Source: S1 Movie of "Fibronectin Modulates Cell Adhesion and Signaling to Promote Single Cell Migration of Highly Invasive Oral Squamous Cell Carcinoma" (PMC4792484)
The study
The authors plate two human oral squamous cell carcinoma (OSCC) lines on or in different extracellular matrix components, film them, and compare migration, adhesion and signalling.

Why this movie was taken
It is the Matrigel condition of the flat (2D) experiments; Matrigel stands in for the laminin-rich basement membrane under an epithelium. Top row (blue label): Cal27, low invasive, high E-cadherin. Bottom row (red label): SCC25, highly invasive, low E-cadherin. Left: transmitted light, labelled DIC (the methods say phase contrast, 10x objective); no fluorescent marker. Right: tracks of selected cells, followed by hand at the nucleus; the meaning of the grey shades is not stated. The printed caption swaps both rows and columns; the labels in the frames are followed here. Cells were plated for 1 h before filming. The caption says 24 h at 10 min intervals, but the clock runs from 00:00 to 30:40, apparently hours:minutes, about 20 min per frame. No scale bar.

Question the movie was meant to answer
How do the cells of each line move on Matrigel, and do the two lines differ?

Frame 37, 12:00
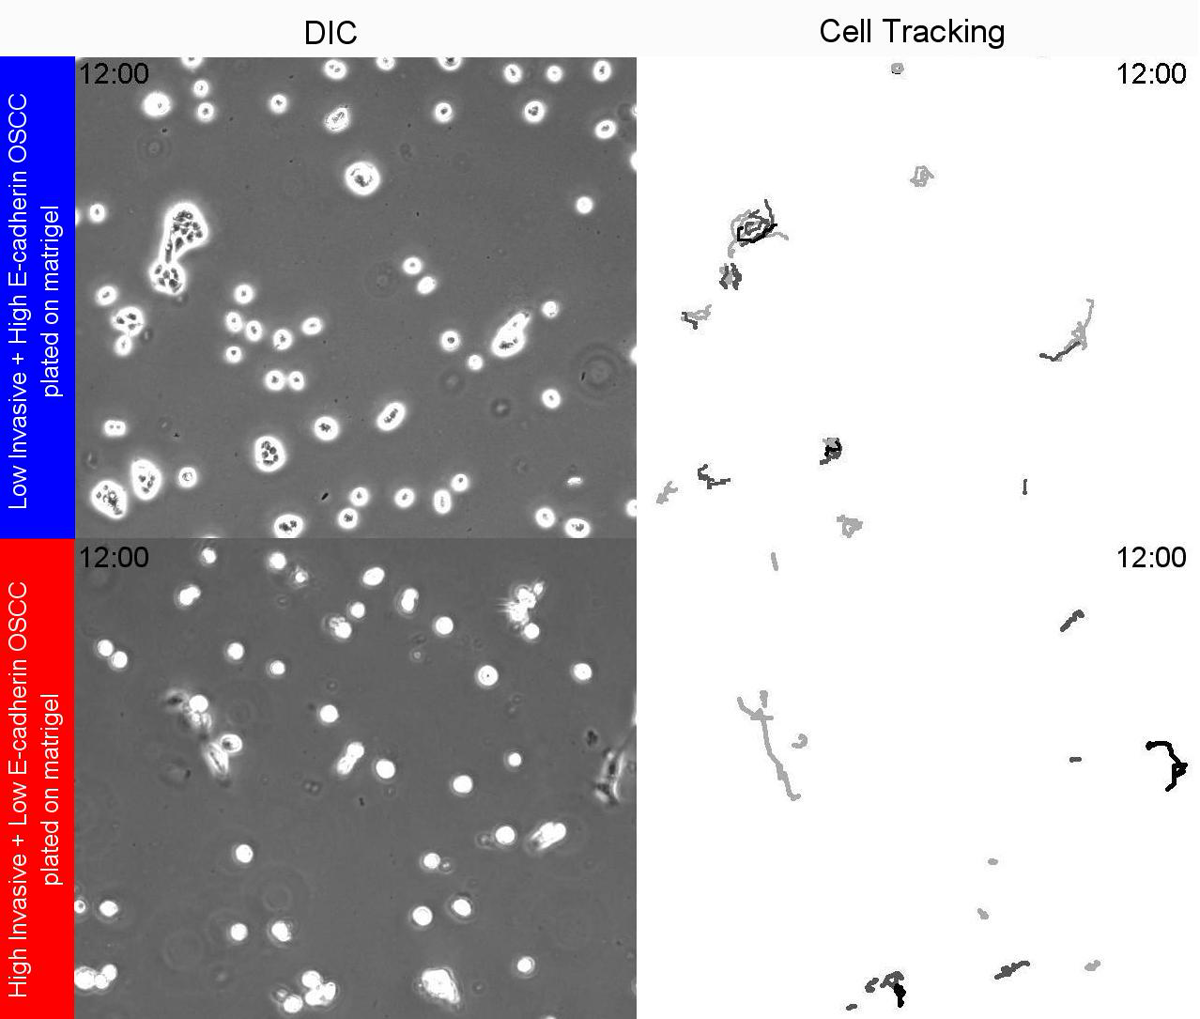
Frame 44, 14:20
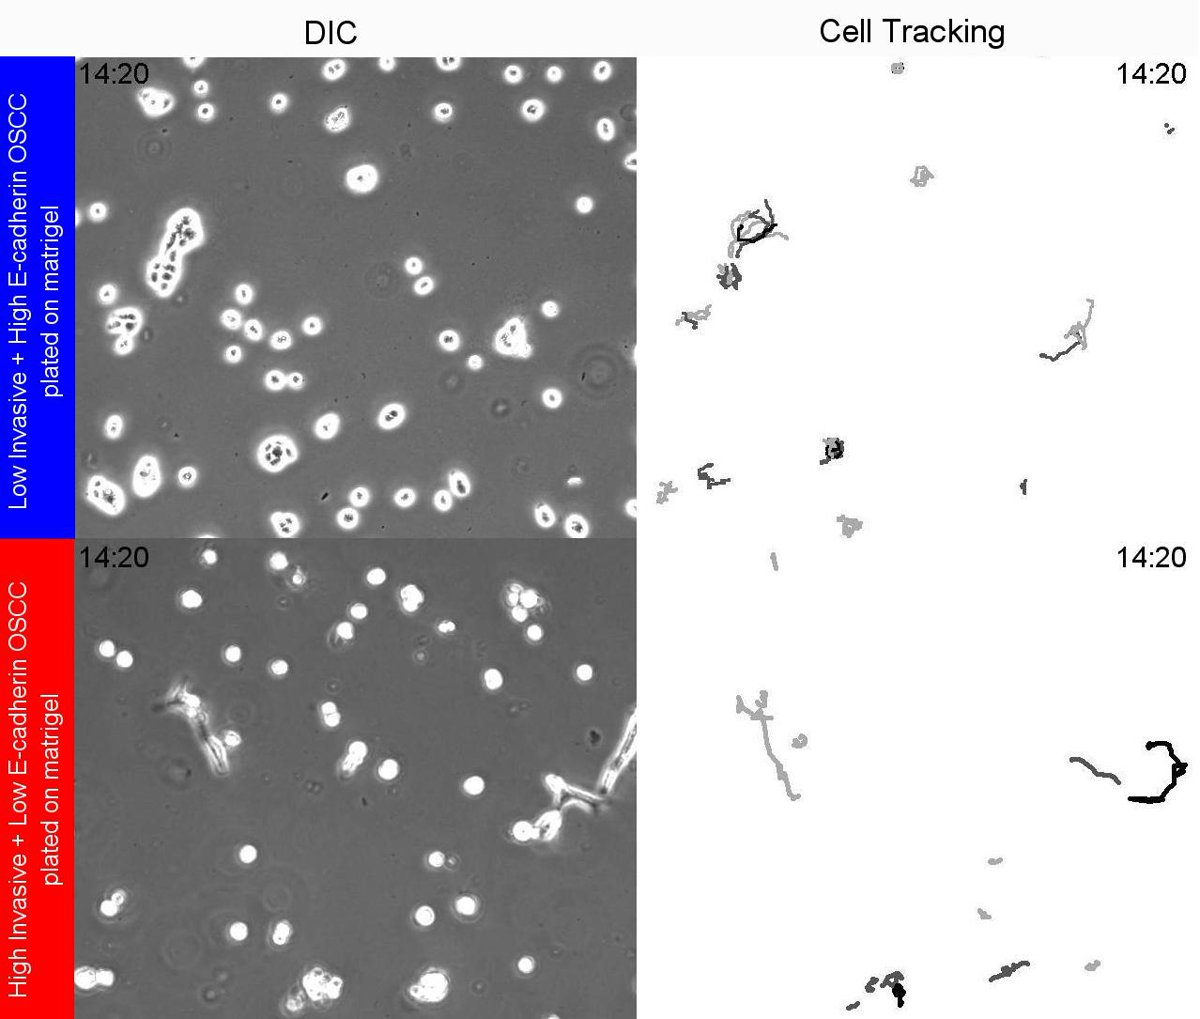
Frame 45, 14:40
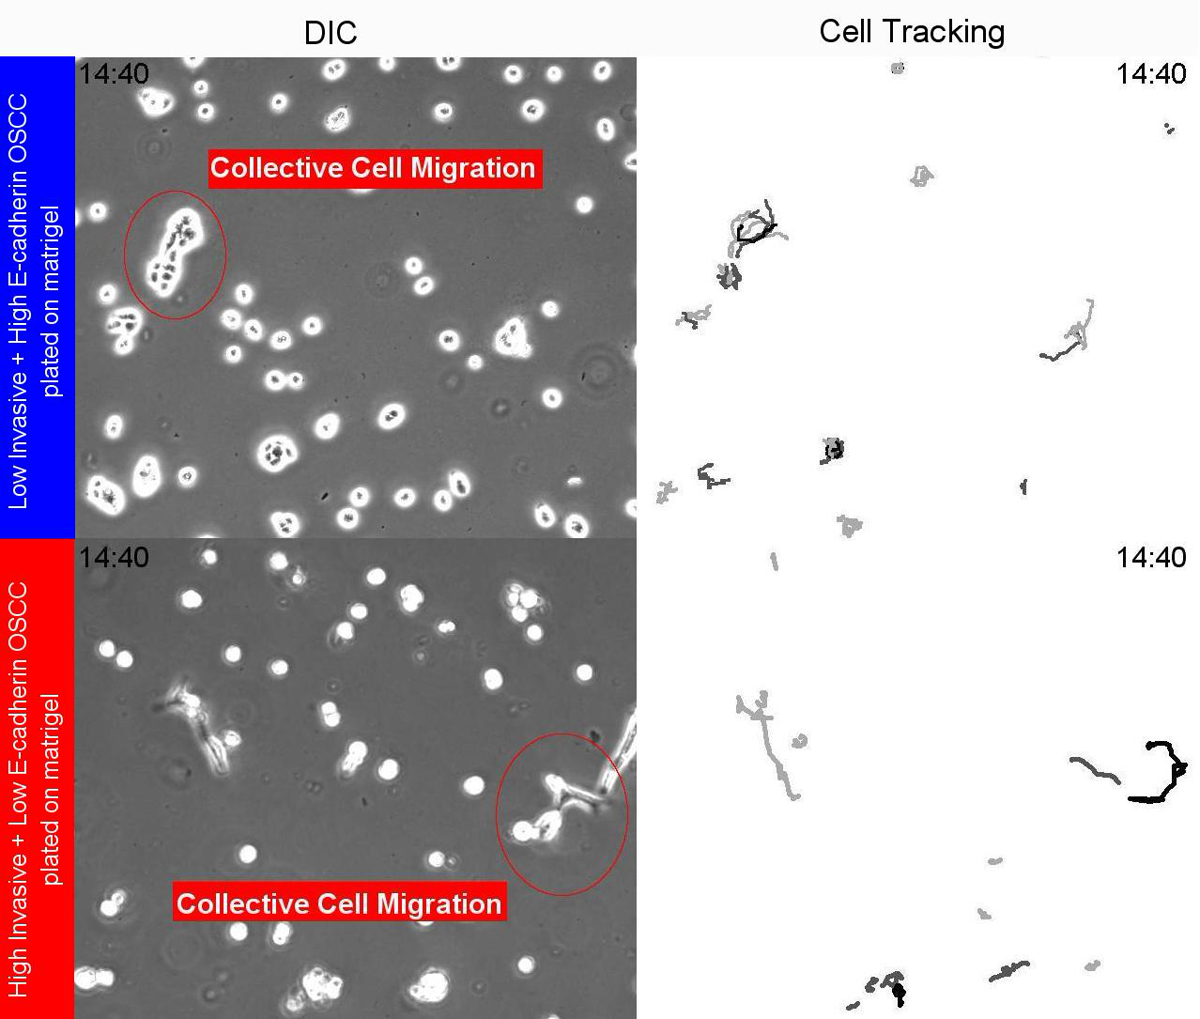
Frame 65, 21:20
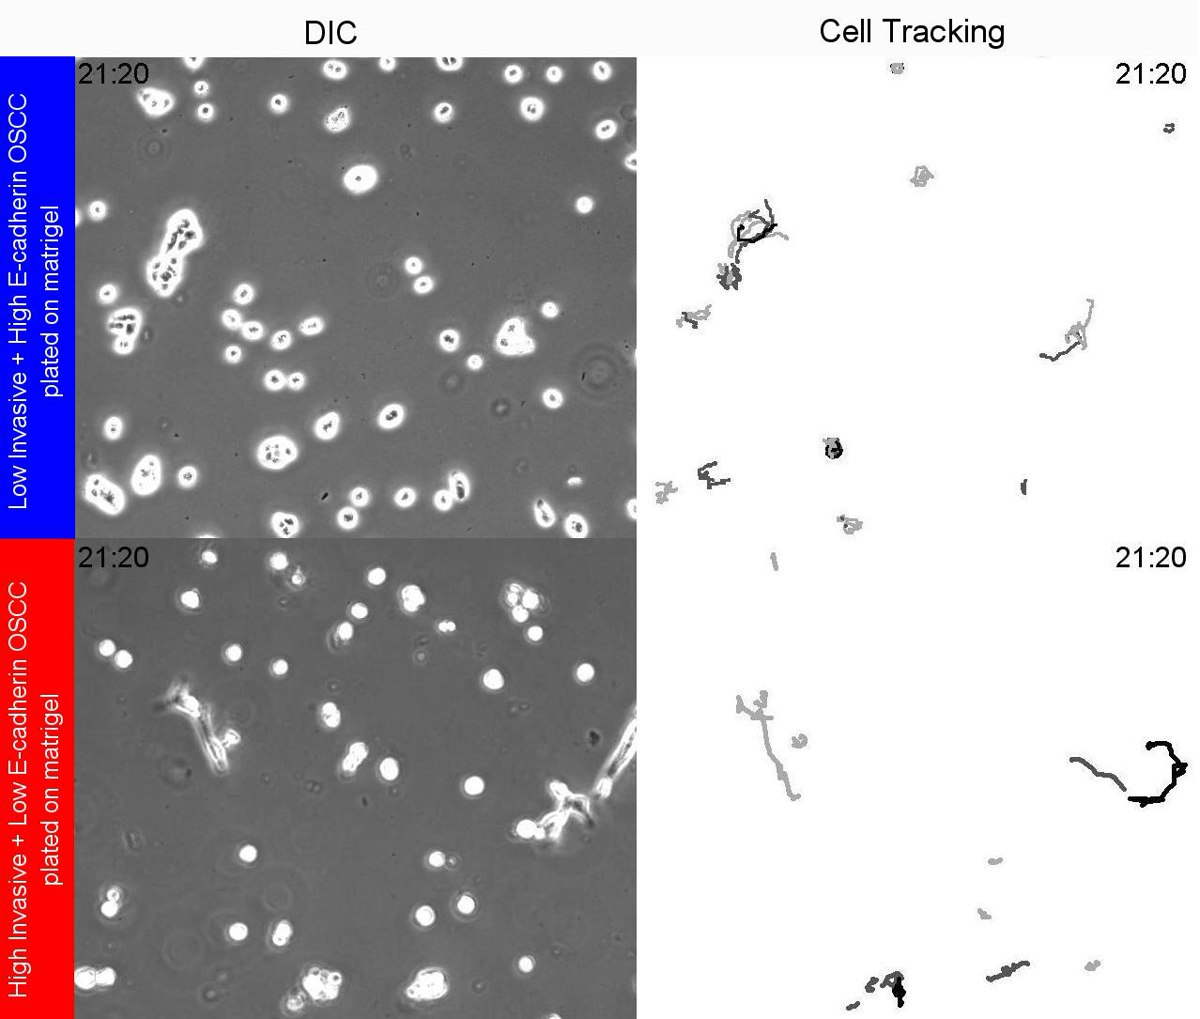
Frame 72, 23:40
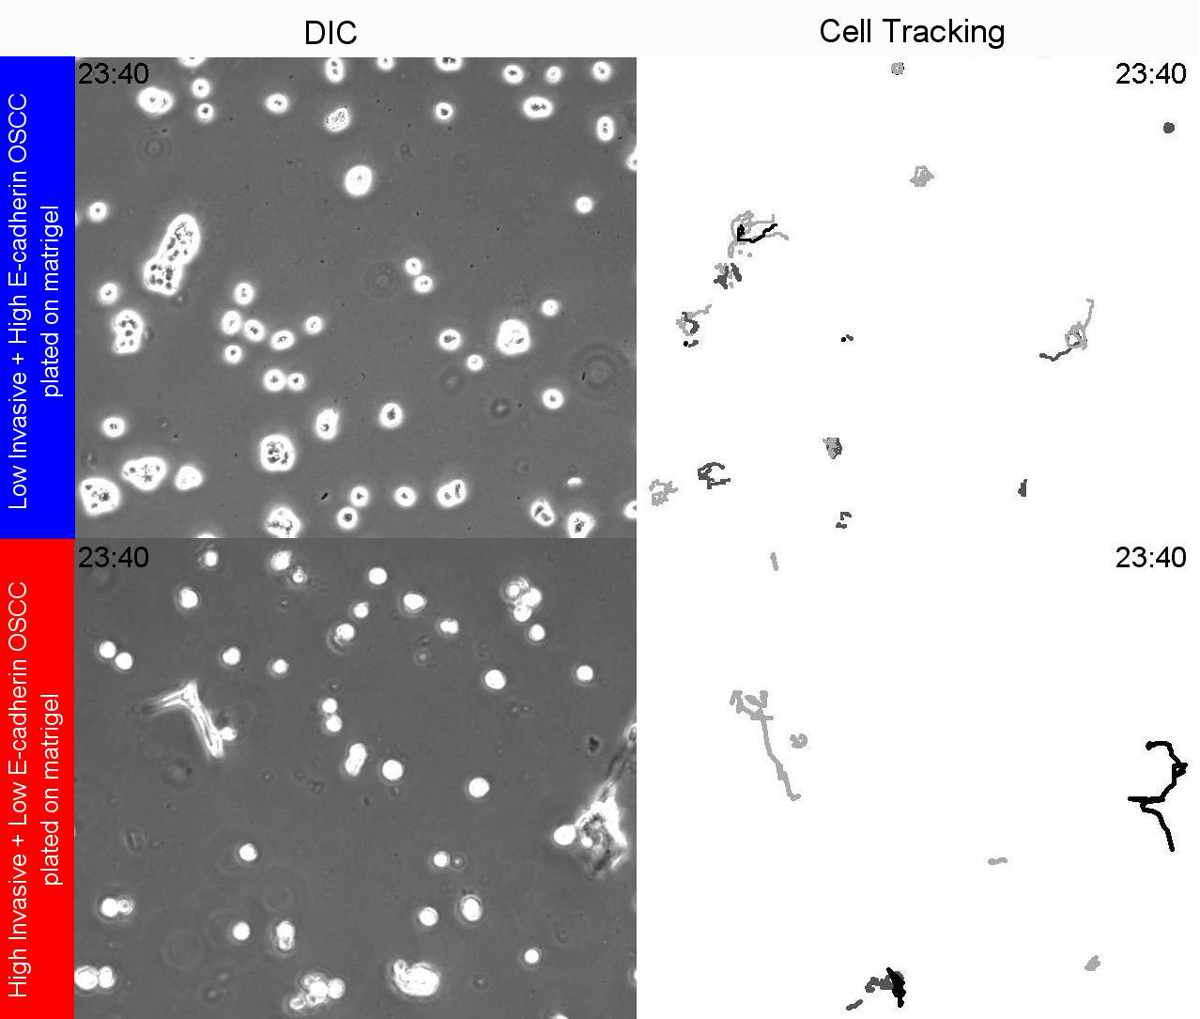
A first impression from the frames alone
Debris and non-contacting round cells are displaced with the contracting SCC25 mass, so the Matrigel itself seems to be pulled. Seen: a dark speck beside the strand, apparently not on it, barely moves up to about 22:00. It then shifts by more than a cell diameter toward the field bottom, in the direction the mass travels (clearest 23:40-30:40). Isolated round cells nearer the mass first shift toward the strand, then slightly downward when the mass descends, and one appears to relax back a little after 27:40. Cells and specks farther away move much less. A speck cannot crawl, so it is a better passive marker than the round cells in the notes. Known: contractile cells deform soft basement-membrane gels over several cell lengths. Inference: part of the tracked 'migration' here is matrix displacement, and strain could carry signals to neighbours. Uniform stage drift does not fit the spatial gradient; a hidden process touching the speck could.

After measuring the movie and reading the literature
Contracting cancer cells drag gel and neighbours inward
In one film of invasive oral cancer cells on soft Matrigel, debris specks and separate round cells several cell widths away are drawn toward a contracting clump, so some of what was tracked as migration is probably movement of the gel beneath the cells.

The test that would prove the cause, beads in the gel with and without blocking contraction, cannot be run on this film. There is one SCC25 field, and no other movie uses Matrigel. In the last interval, frames 84-93, the wider field is mixed: only 8 of 26 distinct debris features near the mass move more than 1 px inward, although the original speck keeps descending. I therefore claim a converging field only for frames 25-82.

Matrigel is a soft gel, and a cell that pulls hard can move the ground under its neighbours. In frames 65-82, 13 of 13 distinct debris features within 300 px of the mass moved inward by more than 1 px; after removing the small far-field drift, all 13 were still inward, 10 by more than 1 px. In frames 25-44 it was 13 of 14, or 12 after correction. Debris above went down and debris below went up. Displacement faded from 12 px (two features) through 5 and 3 to below 1 px with distance. Stage drift cannot do this, and debris cannot crawl. Near the later site of the mass, the same tracker found no inward motion before it arrived.

The speck moved 30 px after the freeze, more than a cell diameter, with a second speck beside it. Its supposed rest before 22:00 is largely a frozen still, frames 45-64, and it had already moved 15 px while a cell passed against it.

Round cells moved with the nearest debris (correlation 0.83, n=12, and 0.89, n=10; 0.75 and 0.68 after mean-centring), but about 1.8 times as far. Drag is the best explanation of the shared direction; the excess may be depth or active movement. One neighbour had a process reaching the mass, and C527 outran its debris, so passive capture is unproven. Relaxation is not established. Cal27 shows no broad field, yet 25 of 182 local feature-windows exceeded 1 px inward, so a line difference is not claimed.

The paper reports S1 as collective migration, and neither its text nor Figs 1 and 6 mention gel movement. Three of 11 track groups at frame 44 are round cells in this zone; the effect on Fig 1A is unknown. The phenomenon is known: beads in Matrigel move toward MDCK masses, and ROCK inhibition nearly halts them; convective flow of cells on Matrigel is published. What remains new is the OSCC example and a caution about this assay.

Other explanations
1) Stage or registration drift as the cause (<0.03): far-field median is only 0.8 px; opposing directions above and below; 13/13 and 13/14 still inward after subtraction. 
2) Hidden process holding the speck as the sole cause (about 0.07): no process seen reaching the speck, C436 or C475 at this resolution, and the field does not rest on one speck; but cell contact at 28-32 does contaminate its early motion. 
3) Active attraction of round cells as the only cause (about 0.05): cannot move debris. As an addition to drag, about 0.4, given the 1.8x slope. 
4) Medium flow carrying loose debris (about 0.03): would not converge on the mass; not directly tested. 
5) Optical or focus artefact (<0.03 for 25-82): the image jump is at 83-84. It may contribute to the mixed 84-93 result.

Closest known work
Nearest, PMC4571640 (opened at passages), MDCK on Matrigel: embedded beads move toward cell masses, ROCK inhibitor slows them about tenfold. Same substrate and same effect, better tested; differs in cell type and in not concerning miscounted migration. 
PMC6834294 (opened at passages), several cell types including A431 epidermoid carcinoma: cells on Matrigel 'repositioned by a contractility-driven convective plastic flow', with a caution about interpreting tube assays. Same mechanism and similar caution; denser cultures, not OSCC. 
Left as new: only the OSCC example and its bearing on this paper's Matrigel tracks. 
Vernon 1992 (cited there, not opened). PMC2711623, PMC6478854, PMC8671857 (search abstracts only): long-range matrix cues in fibrin/collagen, HNSCC contractility.

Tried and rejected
First tracker included cell halos; replaced by masked, forward-backward-checked tracks. My earlier '16 of 16' counted features of the same object twice; merged count is 13 of 13. Hand-seeded D474, D585, D600, D265, D122, D246 wander or jump; not relied on. C425 joins the lower cluster and C466 has a process, so neither shows late passive drag. Dropped: elastic relaxation, consistent inward field in 84-93, line difference as a finding, drag-before-contact for C527. Cal27 near two clusters: medians -0.13 to 0.47 px, but 25 of 182 feature-windows (12/66 and 13/116) exceeded 1 px inward with looser masking, so small local pulls by Cal27 are not excluded. Second SCC25 strand: 2.9-6.0 px at 70-110 px, only 1/2, 3/4, 4/7 above 1 px. S6 drift not separable.

